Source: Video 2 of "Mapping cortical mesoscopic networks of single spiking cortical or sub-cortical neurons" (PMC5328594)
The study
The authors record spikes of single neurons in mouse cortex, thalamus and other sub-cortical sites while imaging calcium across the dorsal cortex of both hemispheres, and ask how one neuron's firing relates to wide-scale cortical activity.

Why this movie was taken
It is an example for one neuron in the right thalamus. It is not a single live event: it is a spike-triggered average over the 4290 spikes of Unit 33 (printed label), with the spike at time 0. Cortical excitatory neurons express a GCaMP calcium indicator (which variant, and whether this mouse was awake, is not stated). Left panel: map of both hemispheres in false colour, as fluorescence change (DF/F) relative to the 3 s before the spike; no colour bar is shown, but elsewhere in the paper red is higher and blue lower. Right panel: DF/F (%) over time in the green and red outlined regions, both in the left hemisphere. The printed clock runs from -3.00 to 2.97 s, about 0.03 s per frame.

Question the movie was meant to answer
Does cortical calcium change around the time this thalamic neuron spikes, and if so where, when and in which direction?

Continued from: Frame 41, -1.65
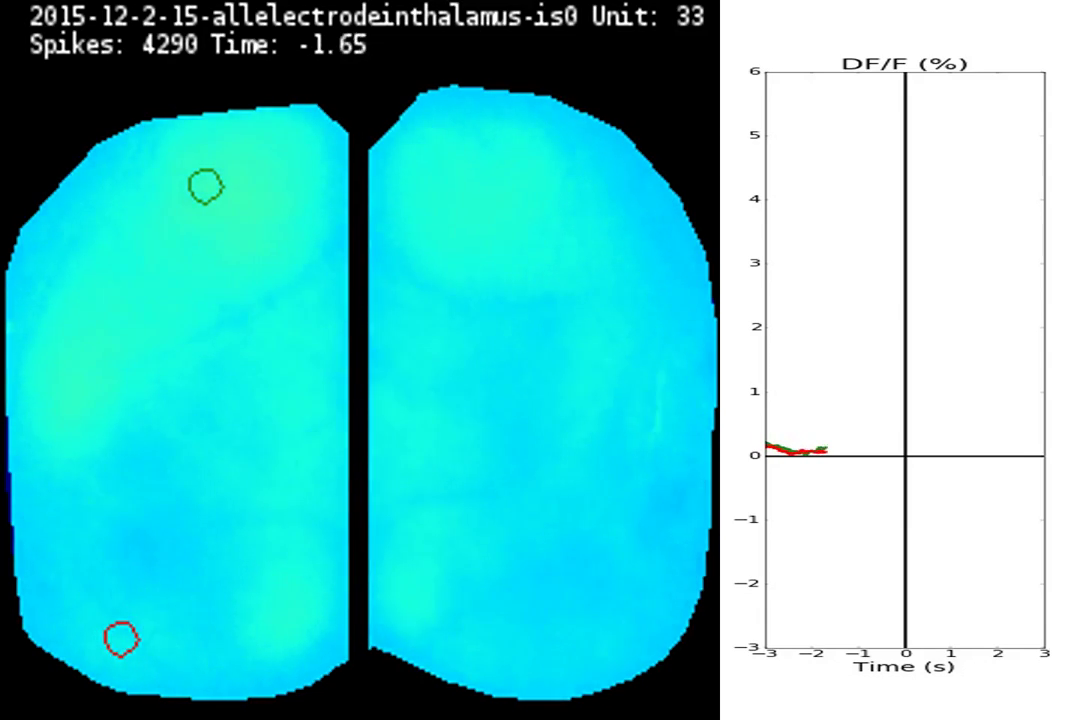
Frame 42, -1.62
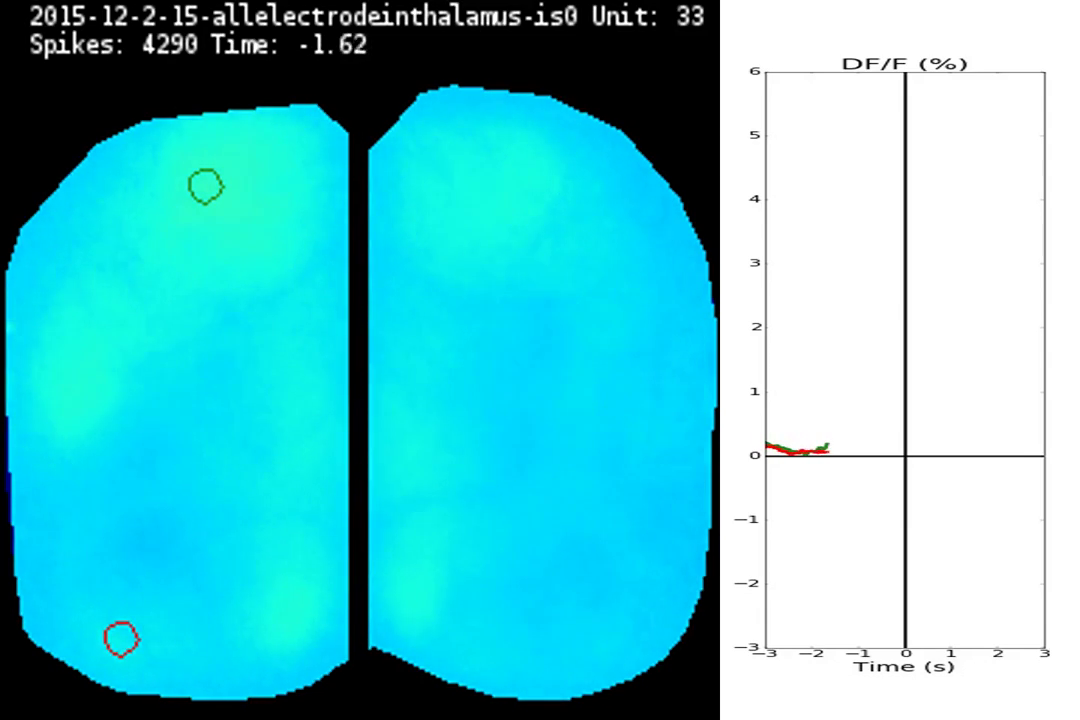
Left frontal cortex holds the calcium it gained over the last 0.1 s while the tissue linking it to other areas drops back, so the frontal, left lateral and retrosplenial areas stand apart again. Nearly all of cortex loses about 0.02% in this single step, but unevenly: the left frontal core loses only about 0.01%, while the left lateral core and the band joining the two lose about 0.04%. The right frontal patch contracts and right mid-cortex dims. The paired posterior retrosplenial patches do not fall, so they stand out more sharply.

The anterior region's trace reaches nearly 0.2%, while the posterior one stays slightly under 0.1%, the clearest split between them so far. That climb was built over several frames as the frontal core brightened, so it reflects the slow frontal gain and not a new burst of activity in this step. The joined band was again quick to break, and I put less weight on the coactivity I inferred from it at -1.65; the cores that survive each shift are firmer evidence. The anterior gain is still within the slow drift seen earlier, so it is something to follow, not yet a spike-linked response.

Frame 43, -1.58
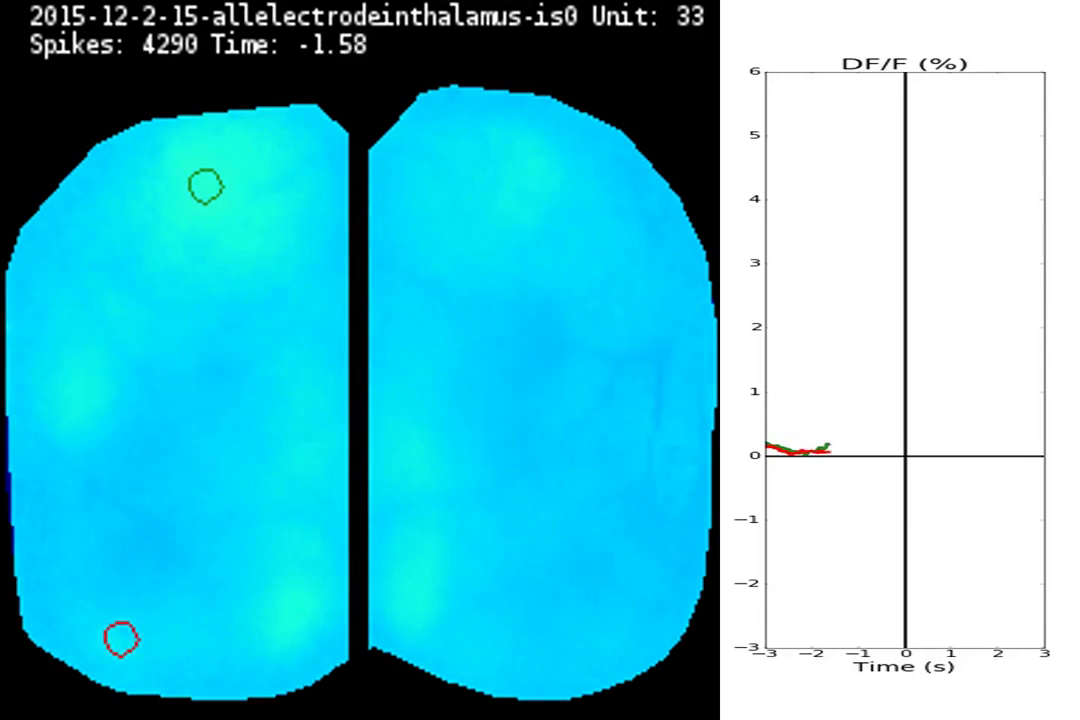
Most of cortex probably did not change its firing much in this 0.03 s. The frontal and left lateral cores shrink toward their centres and the right frontal patch falls to a small faint spot, but almost all of cortex loses a similar 0.03% at once, and GCaMP clears calcium too slowly for falling activity to explain so broad a one-step loss. Vessel-like lines sharpen in right lateral cortex at the same moment. They have now accompanied dips and a rise, which fits slight movement or vascular pulsation better than either direction of neural activity.

The anterior region shares the loss, by about 0.02%, which is too little to show in its trace; that stays just under 0.2%, and the posterior one slightly under 0.1%. The slow anterior gain has therefore survived so far, although it has not grown.

The paired retrosplenial patches change least, so they remain the steadiest candidate for shared, slow activity. The left frontal core now clearly outlasts its right partner, but one frame of asymmetry at this size is not evidence of a thalamic spike-linked response.

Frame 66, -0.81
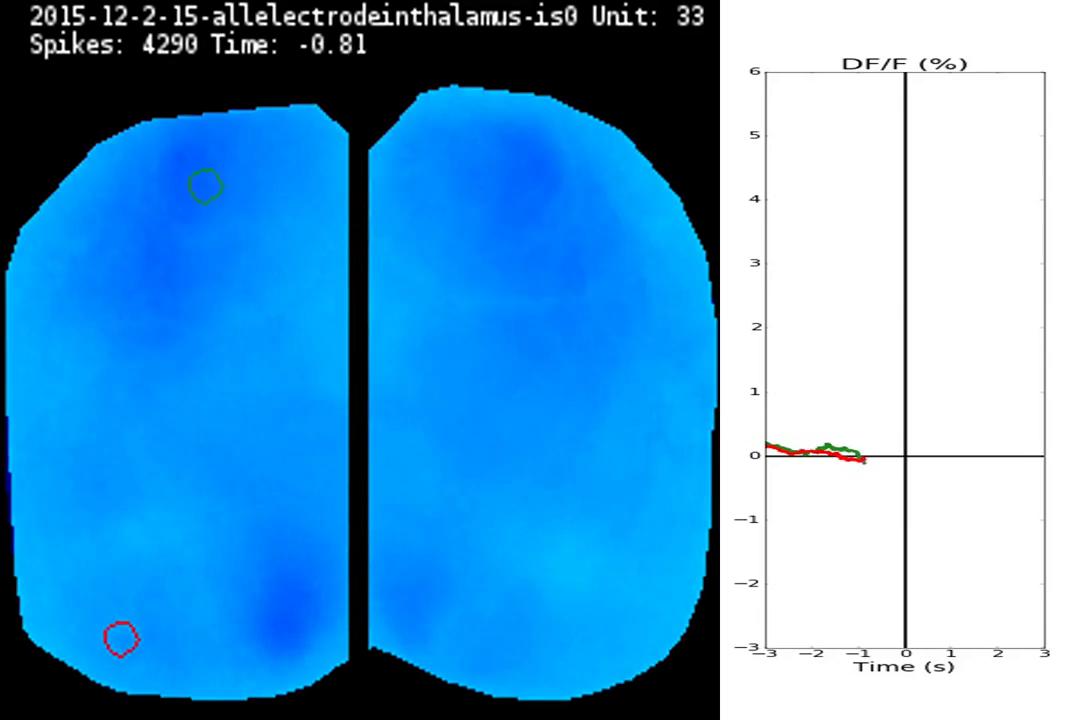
Cortical excitatory activity is probably falling across both hemispheres, with areas declining in sequence. Cortex as a whole never regained the level it lost at -1.58, so that step, which I took for movement or pulsation, was probably the start of this decline. Calcium drops first in parasagittal mid-cortex, to almost -0.1% by -1.35, then in retrosplenial cortex, which turns from a relative high into the deepest low by -0.94, about -0.2% and stronger on the left. Anterolateral cortex holds out until about -1.04, then falls quickly, so by -0.81 paired frontal lows match the left posterior retrosplenial low while the rest of the retrosplenial strip partly recovers.

The traces agree: the posterior region slips below baseline first, and the anterior one drops from nearly 0.2% to nearly -0.2%, supplying the sub-baseline values I predicted at -2.70. My view of the retrosplenial patches as a steady elevation was wrong; they look more like a strongly fluctuating node.

This decline lasts hundreds of milliseconds, compatible with reduced firing filtered by GCaMP. Its bilateral order suggests a shared network state withdrawing from medial to frontal areas, though haemodynamics could contribute. It may be a pre-spike trough: the frontal fall is already larger than the earlier drift and still under way, but its link to the spike is not yet proven.

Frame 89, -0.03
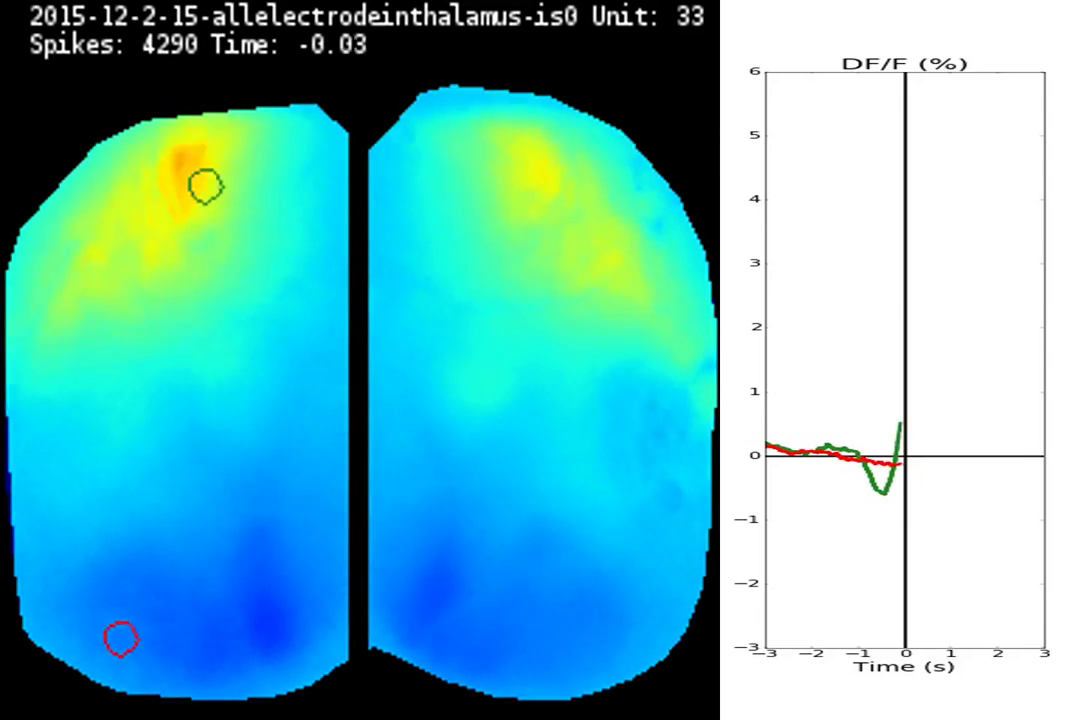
Anterolateral cortex, probably frontal-motor and anterior somatosensory, swings from suppressed to strongly active in both hemispheres before the thalamic spike. Its calcium sinks to nearly -0.6% on the left and about -0.45% on the right near -0.44 s, while the rest of cortex dips only slightly, then climbs steeply past 0.6% at the anterior region. This is the first convincing spike-linked signal.

Mid-lateral patches, probably somatosensory, turn up first, reaching half of their small rise about 0.35 s before the spike, while frontal cortex is still near its lowest. Right mid-cortex and the anterior midline follow at about -0.2 s. The much larger anterolateral rise passes half about 0.1 s before the spike, in core and margins and in both hemispheres within about one frame. Posterior cortex does not join: posterior retrosplenial areas stay lowest, near -0.2%, and the posterior trace drifts to just past -0.1%.

Because GCaMP lags firing, cortex probably re-engages before this spike. Renewed corticothalamic input could then help fire the thalamic neuron, perhaps as a rebound burst after quiet, though a shared driver would look the same. Earlier spikes in the same burst or train, or temporal filtering, could also spread a response before time 0. The stronger left core argues against purely direct drive from right thalamus.

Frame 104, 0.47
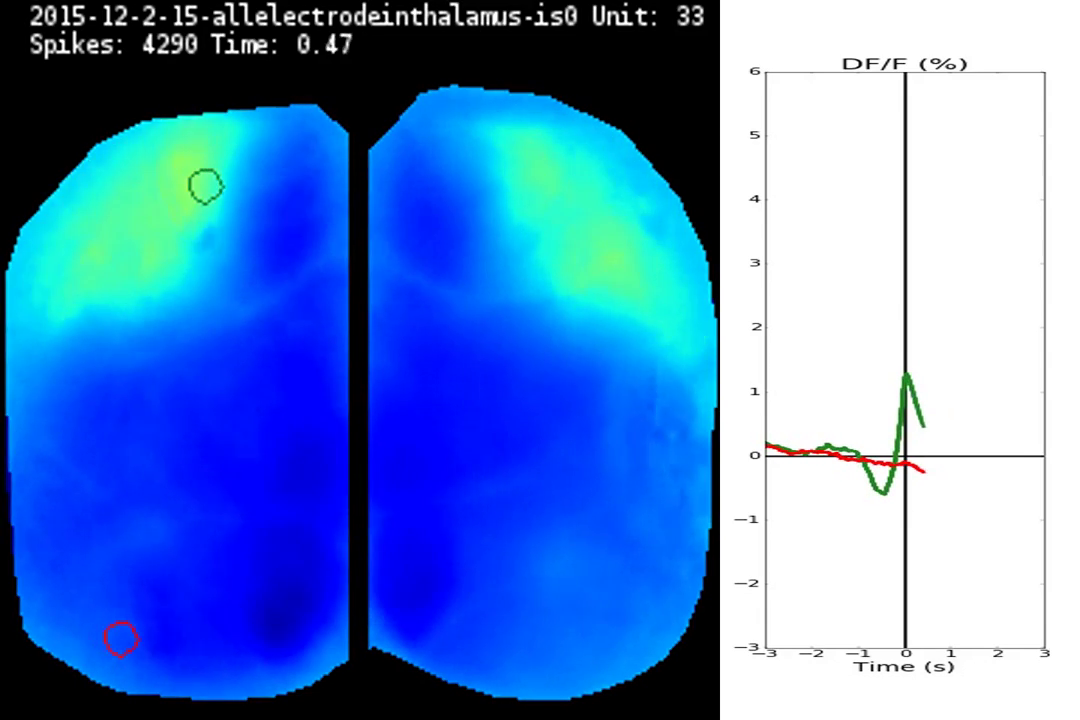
Anterolateral cortex reaches its peak just after the thalamic spike and then quickly disengages, while the rest of cortex sinks well below baseline. Frontal and lateral cores, probably motor and somatosensory, peak together at about 0.07 s in both hemispheres, near 1.3% in the left frontal core and 1.0% in the right. The anterior trace peaks near 1.2 to 1.3%, then falls to roughly 0.4%. Because GCaMP lags firing and the climb began before time 0, much of the cortical drive probably precedes the spike, and the smooth decline fits firing dropping as calcium clears. The stronger left frontal core and shared timing still suit a bilateral network state better than direct output from right thalamus.

Mid-cortex and medial frontal cortex join briefly, rising to 0.1 or 0.2% around the spike. From about 0.1 s they and retrosplenial cortex fall, and most are below baseline by about 0.25 s. By 0.44 s mid-cortex is near -0.3% and retrosplenial cortex about -0.45%, nearly as deep as the frontal trough before the spike. The posterior trace, only about -0.25%, misses most of this. It could be reduced firing, perhaps network competition, but increased blood volume absorbing light after the activation could contribute too.

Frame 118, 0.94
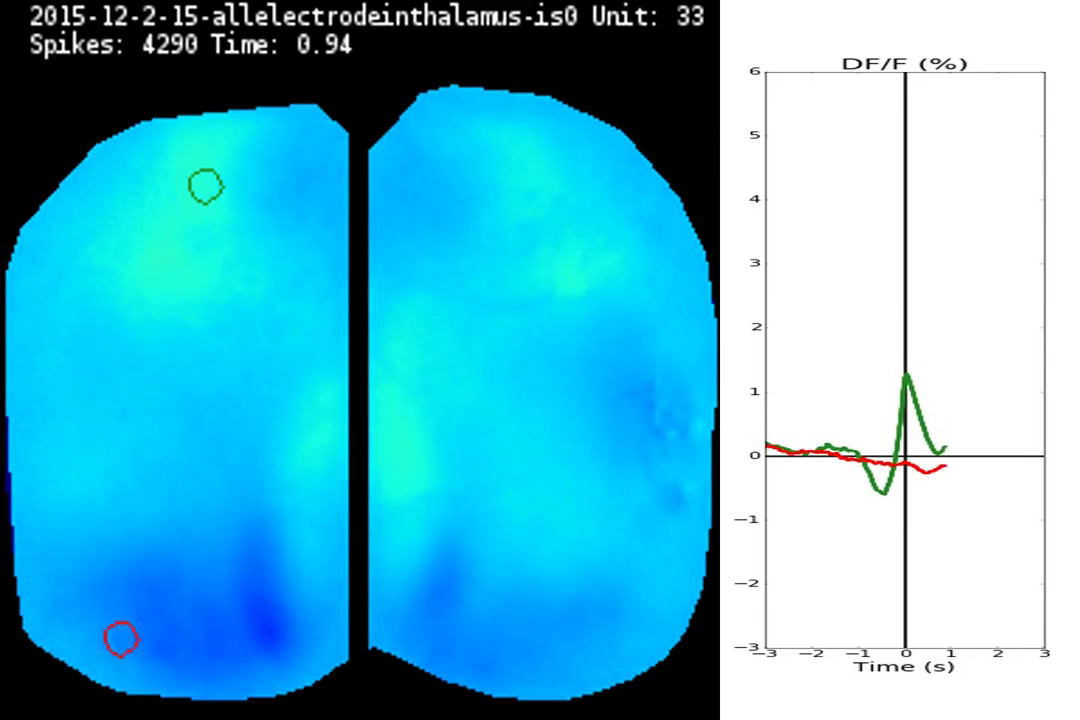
The anterolateral network finishes disengaging, and the suppressed medial and posterior cortex recovers. The motor and somatosensory cores fade together in both hemispheres, and the anterior trace bottoms near 0.05% at about 0.7 s, without an undershoot like the pre-spike trough. Everywhere else calcium reaches its lowest together at about 0.5 s, near -0.5% in left retrosplenial cortex, with the low broader on the left. It starts to recover by about 0.55 s, while the cores are still falling, so the two zones briefly move in opposite directions. After about 0.78 s nearly all of cortex rises, with paired midline highs, probably anterior retrosplenial or cingulate and stronger on the right, and weak anterolateral patches. Retrosplenial lows shrink to oblique strips, and left posterior cortex lags.

This recovery weakens the blood-volume explanation I offered at 0.47: blood volume in mouse visual cortex follows neural activity by close to one second (PMC4922613), when darkening should deepen. Renewed excitatory activity after network suppression is probable, but the mottled, vessel-like texture in right lateral cortex keeps some vascular or movement contribution possible. Both traces change by only about 0.1% in this late rise, but they miss the midline, which swings up by about half a percent, well beyond the early drift.

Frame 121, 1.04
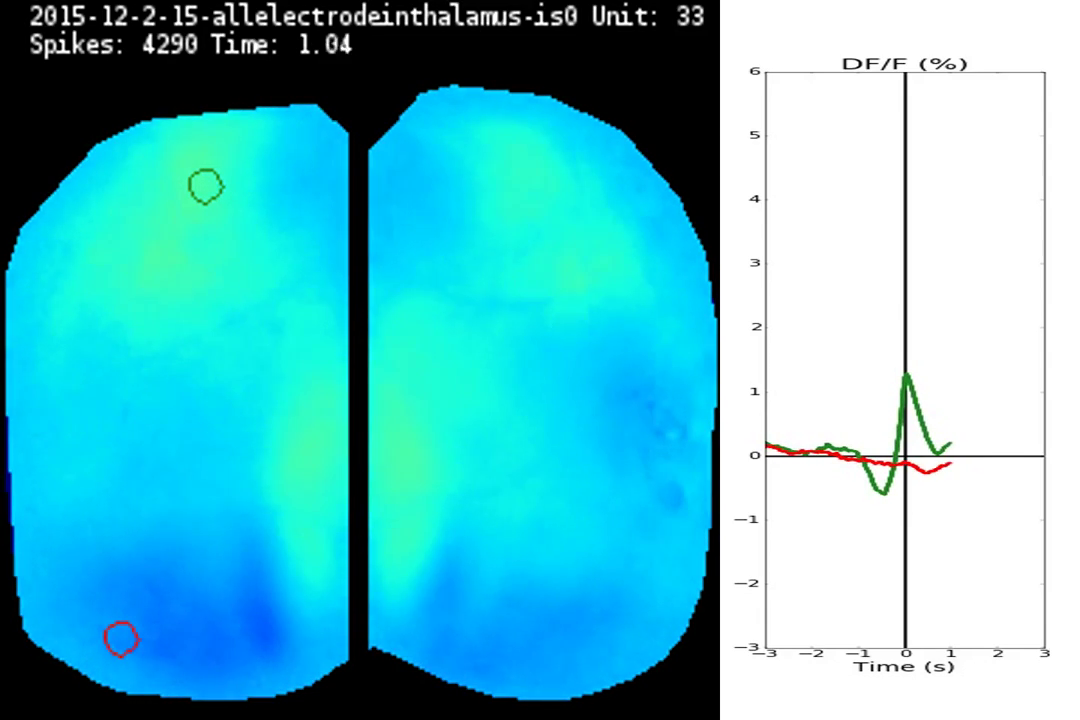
Medial and anterolateral networks are now re-engaging together, which differs from the period after the spike, when medial cortex sank below the active anterolateral areas. Calcium rises at every step over 0.1 s in paired midline strips, probably retrosplenial and cingulate, as they lengthen forward and backward. The left strip nearly catches up with the right, so the right-sided bias I noted at 0.94 was mostly a brief lead. The motor and somatosensory cores also strengthen in both hemispheres, while medial frontal cortex stays low and left posterior cortex lags despite a slight gain.

The steady, regional, bilateral growth fits shared excitatory activity returning after suppression, perhaps through callosal and reciprocal links, better than single-frame flicker. The last step is broader and may include some whole-map shift. The anterior trace reaches only about 0.2% and the posterior one about -0.1%, but neither samples the midline strips. These now stand near 0.25%, about 0.7% above their low half a second earlier, so medial cortex overshoots its starting level and does not merely return to baseline. Later spikes of this neuron, if it fires in trains, could also contribute.

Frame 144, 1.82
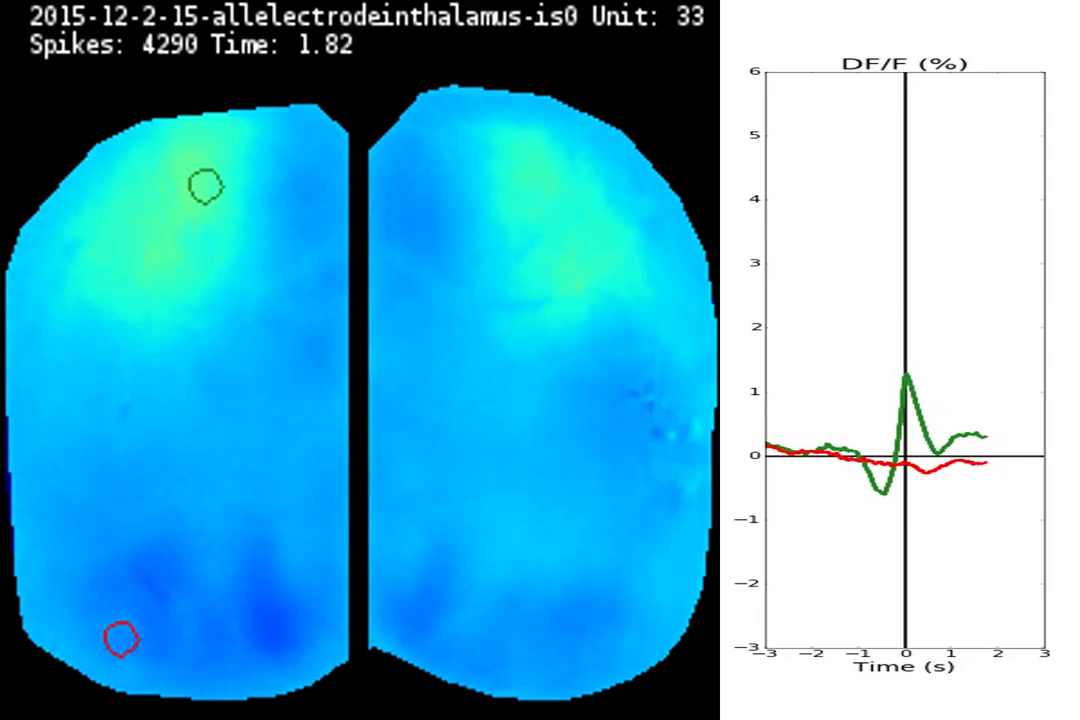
The medial and anterolateral networks part company: medial cortex disengages while anterolateral cortex stays mildly active. The paired midline strips, probably retrosplenial and cingulate, hold until about 1.3 s, narrow, then fade over roughly 0.4 s, the left slightly outlasting the right. Medial frontal lows and the oblique posterior lows then deepen, more strongly on the left posteriorly. Meanwhile the motor and somatosensory cores persist in both hemispheres, and the anterior trace plateaus near 0.35% before easing to about 0.3%. The posterior trace levels off at about -0.1%.

The joint re-engagement I described at 1.04 was therefore only a temporary overlap. Cortex returns to a weak version of its spike-time layout, anterolateral high and medial low, which could reflect competing network states or this neuron firing again in trains. The gradual fade is compatible with GCaMP decay. Delayed blood-volume increase could darken medial cortex, but it would not easily spare the most strongly activated anterolateral areas.

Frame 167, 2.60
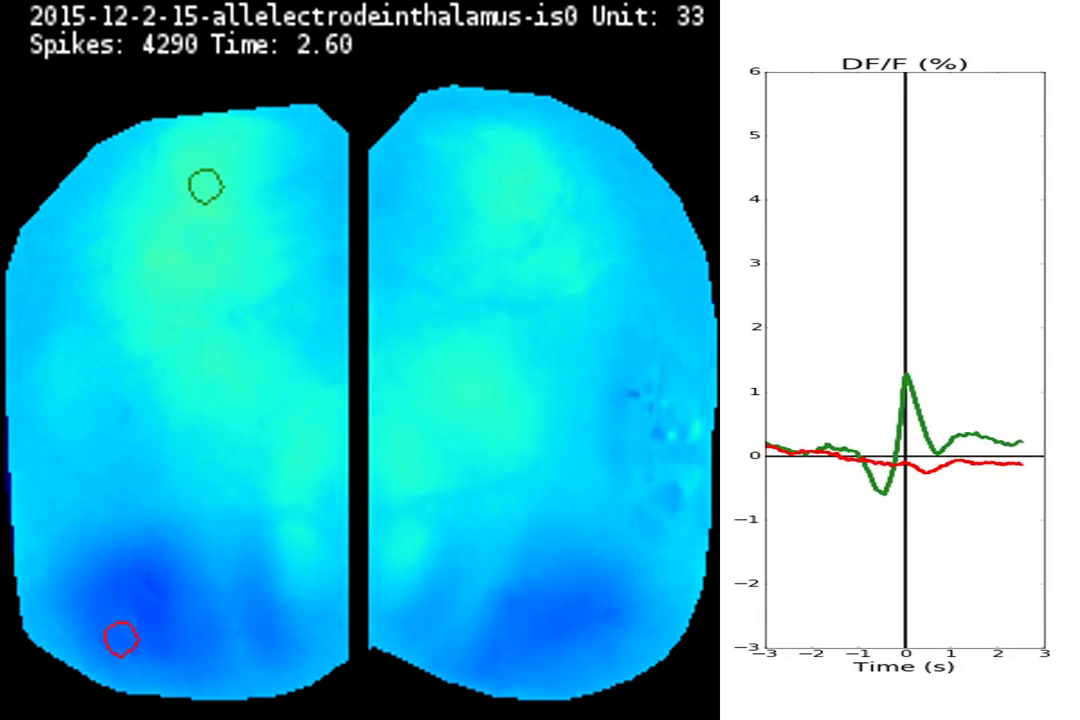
Mildly elevated calcium spreads from the anterolateral cores into parasagittal mid-cortex, probably medial somatosensory and parietal areas, and along the posterior midline in both hemispheres. The cores first fade slowly, until about 2.2 s. Right mid-cortex then starts to brighten, and by 2.33 s both sides have joined, peaking near 2.46 s with the stronger centre on the right. By 2.60 s the elevation has partly receded, leaving that right patch, a left band running from frontal cortex to the midline, and small paired strips, probably retrosplenial. Posterolateral lows, probably visual, meanwhile deepen.

The anterolateral-high, medial-low layout that I read at 1.82 as possibly competing states was therefore temporary. The early right-sided rise could suit input from right thalamus, but two seconds is far too late for direct synaptic drive; later spikes in trains or shared slow fluctuation are likelier. Neither outlined region samples mid-cortex: the anterior trace dips to nearly 0.15% before edging up, and the posterior stays near -0.1%. I would not call this late shift spike-linked.

